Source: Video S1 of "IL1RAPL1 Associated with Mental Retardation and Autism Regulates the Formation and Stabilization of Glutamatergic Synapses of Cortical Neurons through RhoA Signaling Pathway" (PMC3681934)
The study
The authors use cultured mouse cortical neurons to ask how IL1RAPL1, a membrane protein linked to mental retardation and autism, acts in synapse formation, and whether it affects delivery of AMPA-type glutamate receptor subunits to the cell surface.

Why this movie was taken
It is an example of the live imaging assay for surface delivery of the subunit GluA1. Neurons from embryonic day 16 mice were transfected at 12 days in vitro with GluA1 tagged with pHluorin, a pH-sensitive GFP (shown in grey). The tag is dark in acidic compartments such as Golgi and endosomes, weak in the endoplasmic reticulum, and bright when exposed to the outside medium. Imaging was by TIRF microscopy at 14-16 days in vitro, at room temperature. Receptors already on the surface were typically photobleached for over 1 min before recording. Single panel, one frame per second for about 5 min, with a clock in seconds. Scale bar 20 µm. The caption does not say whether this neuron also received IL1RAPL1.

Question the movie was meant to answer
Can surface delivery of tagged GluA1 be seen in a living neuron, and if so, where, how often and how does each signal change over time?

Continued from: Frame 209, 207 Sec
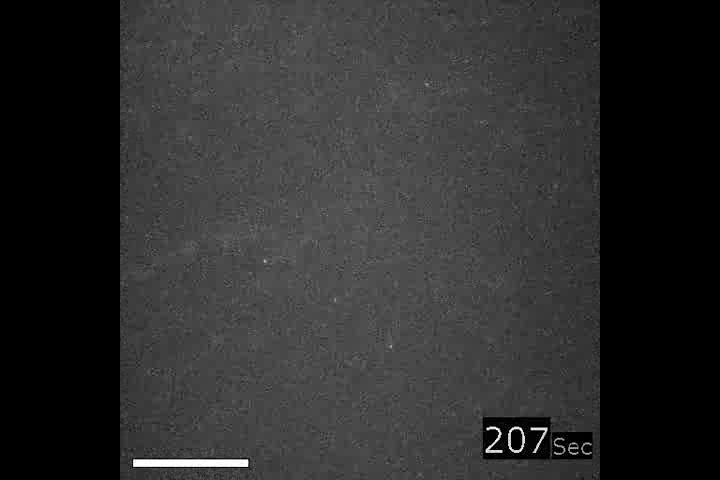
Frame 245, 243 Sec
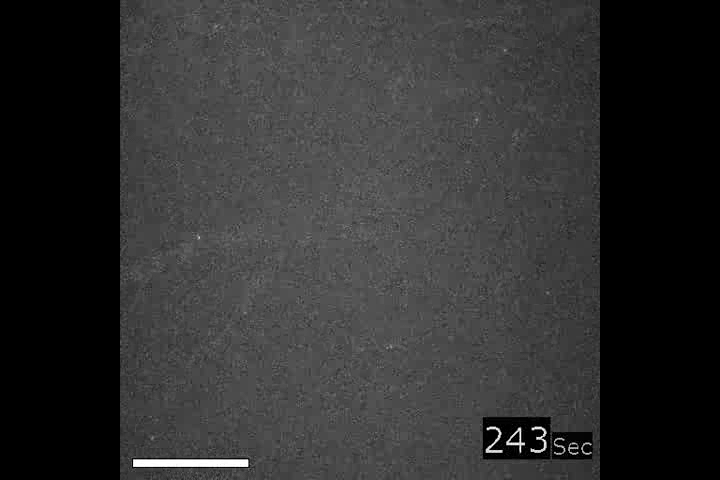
The neuron keeps one patch of GluA1 in place for a long time, goes quiet, then makes two possible deliveries along the same process. The brightest punctum at 207 s is the surviving neighbour first seen at 186 s. It holds position and a nearly constant brightness to 223 s and is lost by 225 s. About 37 s there fits confined receptors or a compartment that stays open, and the level signal argues against gradual dispersal. The other points of 207 s, including the late candidate, are gone by 213 s. One site new at 212 s fades by 216 s and lights again in place at 221-223 s, so a patch may receive receptor more than once. Almost nothing stands out at 231 s.

A strong punctum at 237 s lies at the inner end of the band and is gone by 243 s, when another lights up on the band about 12 µm away. Both are only candidates, but they fit a process receiving receptor. Their separation fits two independent fusions better than slow lateral diffusion.

A site that built up at 200-209 s, and was lost at 210 s, lights again from 240 s and is present at 243 s. Reuse of a fusion site, a pore reopening or recapture could explain it.

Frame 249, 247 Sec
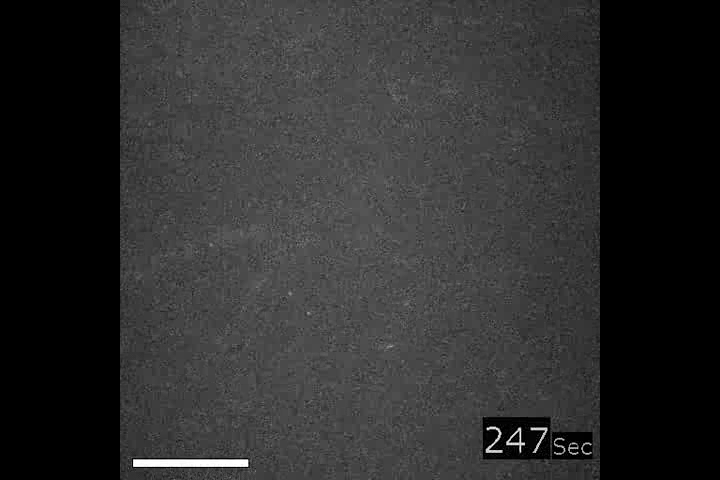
The neuron holds one GluA1 deposit in place for several seconds, as two neighbouring points well under a micrometre apart. The site in the lower part of the field, the same one that built up at 200-209 s, relit from 240 s at one end; its other end, where most of the earlier signal lay, joins at 242 s, and both stay lit through 247 s. The elongated outline, about 1-1.5 µm, is therefore present early and does not grow steadily as receptors spreading along a process would. Two adjacent fusion sites, or two openings of one tubular compartment, fit better, though compression limits how far so small a shape can be trusted.

The band's 243 s punctum is gone by 244 s, so it remains a one-frame candidate. Weaker points from 243 s, scattered tens of micrometres apart, are lost over the next one to three seconds, again as if small deposits clear independently. Two compact points about 5 µm apart appear only at 247 s and are unconfirmed.

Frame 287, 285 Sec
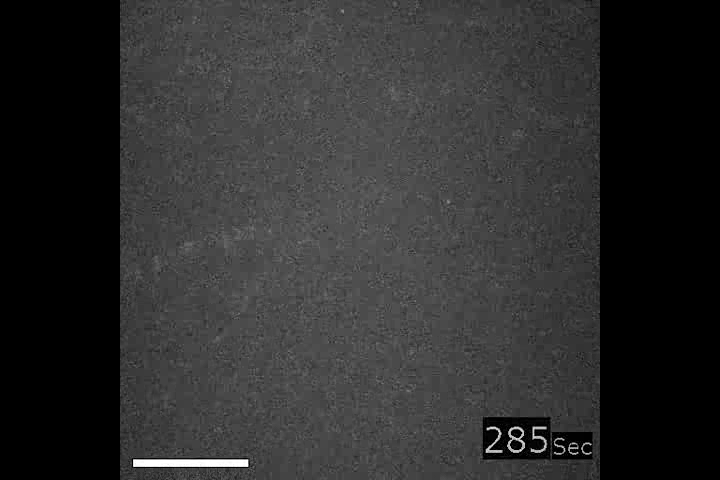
The neuron uses one patch of membrane for GluA1 repeatedly, while strong deposits elsewhere become sparse. The elongated site, already lit at 200-209 and 240-249 s, is dark at 253 s, lights again in place from 256 s, holds level to 265 s and is lost by 272 s, then lights a fourth time at 281-283 s. A favoured fusion spot could explain this, as could a compartment whose pore closes and reopens, or recapture of receptors. In other neurons GluA1 and transferrin receptors show persistent events, and some transferrin-receptor events are followed by a second at the same place, explained by pores closing and reopening (PMC4217495). The two adjacent points switch partly independently: one ends at 265 s while the other lingers a second or two, and only one returns at 281 s.

A weaker site at the upper edge flickers from about 248 to 263 s and lights again from about 282 s, another possible reuse.

The two compact points of 247 s are gone by 253 s, and scattered later points are not confirmed. Two at 285 s, nearly 40 µm apart, include that upper-edge site; the other is only a candidate. The faint band is at most slightly brighter than in mid-recording and the other faint lines do not brighten, so little GluA1 has accumulated at the surface.

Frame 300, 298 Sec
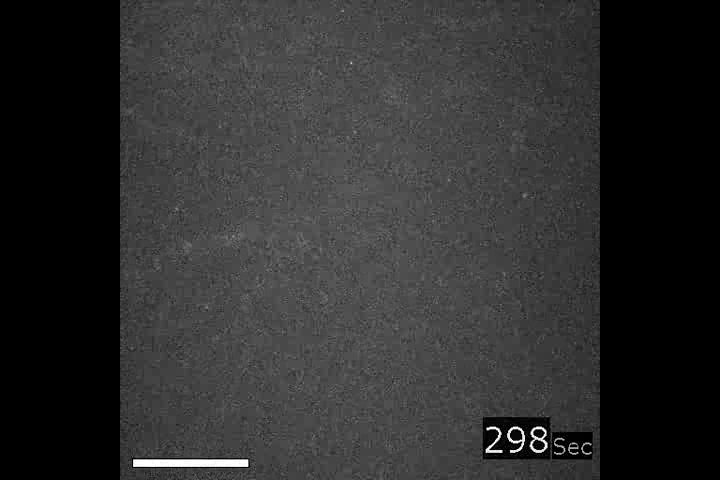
The neuron ends the recording with GluA1 retained at two sites while a smaller deposit clears. One candidate from 285 s, near the upper edge, was lit by about 282 s and stays in place, faintly at times, through 298 s. About 16 s there, at a spot already lit some 20-35 s earlier, fits confined receptors, a compartment whose pore opens repeatedly or repeated small deliveries. The other is gone by 287 s. A punctum about 9 µm from the retained site, absent at 289 s, switches on at 291 s and holds position and brightness to 298 s, so it counts as a probable delivery. Another, new at 287 s, is still present at 289 s and lost by 291 s. A bright point at 298 s, only weakly visible at 297 s, cannot be confirmed.

The faint band persists, and at least two diffuse patches elsewhere also recur in place, as they have since the start, perhaps surface or endoplasmic-reticulum GluA1; fixed background is possible. Overall, the neuron shows scattered, probably independent deliveries lasting from about a second to tens of seconds. Without a synaptic marker or cell outline, synaptic capture remains unproven.

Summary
The neuron makes GluA1, carries it in acidic compartments that quench pHluorin, and exposes it when these fuse with the plasma membrane. Surface receptors can then diffuse, be held in place or be internalised. At 0 s the membrane was almost dark, as expected after bleaching, apart from a faint band and fainter lines, probably processes, that stayed throughout. From about 2 s, puncta appeared abruptly at scattered sites and mostly stayed put until lost. Some lasted seconds (10-13 s, 19-22 s, 52-53 s, 135-136 s, 147-148 s). Others held position much longer: about 52 s at one site (17-69 s, flickering), 45 s at another (149-194 s) and 37 s at a third (186-223 s). Most lasting deposits kept a roughly level brightness and vanished within a second or so instead of fading. Strong and lasting events were sparse from about 97 to 146 s, then resumed. Between 200 and 206 s, two sites built up over several frames. One of them lit four times (200-209, 240-249, 256-265 and 281-283 s). Two sites were still occupied at 298 s. Bleaching, escape and pore closure were not separated, and no large surface pool built up.

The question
The movie answers this partly. Probable surface delivery is visible as sudden, stationary puncta confirmed in successive frames, for example at 52-53 s, 147-148 s, 186-198 s and 291-298 s. Sites were scattered tens of micrometres apart, some on or near the band; no clear preference for the faint processes could be shown, and soma, shaft and spine cannot be told apart. About 50 to 70 bright events occurred in 5 min, roughly one every 4 to 6 s depending on the brightness required, with a quieter stretch near 100-140 s. Of the brighter ones about a third lasted a single frame and about a third 7 s or more. Some faded, some fluctuated or stepped, and many vanished abruptly. Published work describes brief events and persistent ones, with GluA1 held at the insertion site for more than 4 s (PMC4217495); the level plateaus here differ from the slow exponential decay reported there. Fusion itself was not proven, and no effect of IL1RAPL1 can be judged.

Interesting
First, lasting deposits such as those of 60-81, 149-194 and 186-223 s kept their brightness and then disappeared within about a second. The site of 186-198 s rose in a step at 192 s and was lost by 199 s while its neighbour survived. Few receptors may be confined until the last tags bleach or escape, or a compartment may stay open and then close. Confidence is high for the abrupt loss, low for its cause. Varying the laser dose, looking for stepwise bleaching and adding a PSD-95 marker would test this.

Second, the site first lit at 200 s relit three times, from 240 s as two adjacent points under a micrometre apart. It may be a favoured fusion site or a compartment whose pore reopens; such reopening was shown for transferrin receptor in neurons (PMC4217495). Confidence is high for the recurrence, low for its cause. Pulsing acidic medium to tell open from closed compartments, a second pH-insensitive tag, and blocking fusion with tetanus toxin would help.

Third, one punctum rose from about 200 to 206 s and vanished at 207 s, slower than a single rapid fusion, and another strengthened from 200 to 203 s. Successive fusions, receptor capture or a carrier approaching the coverslip could explain it. Confidence is moderate for the rise, low for its cause. Faster imaging of uncompressed data with a second, pH-insensitive tag would separate them.

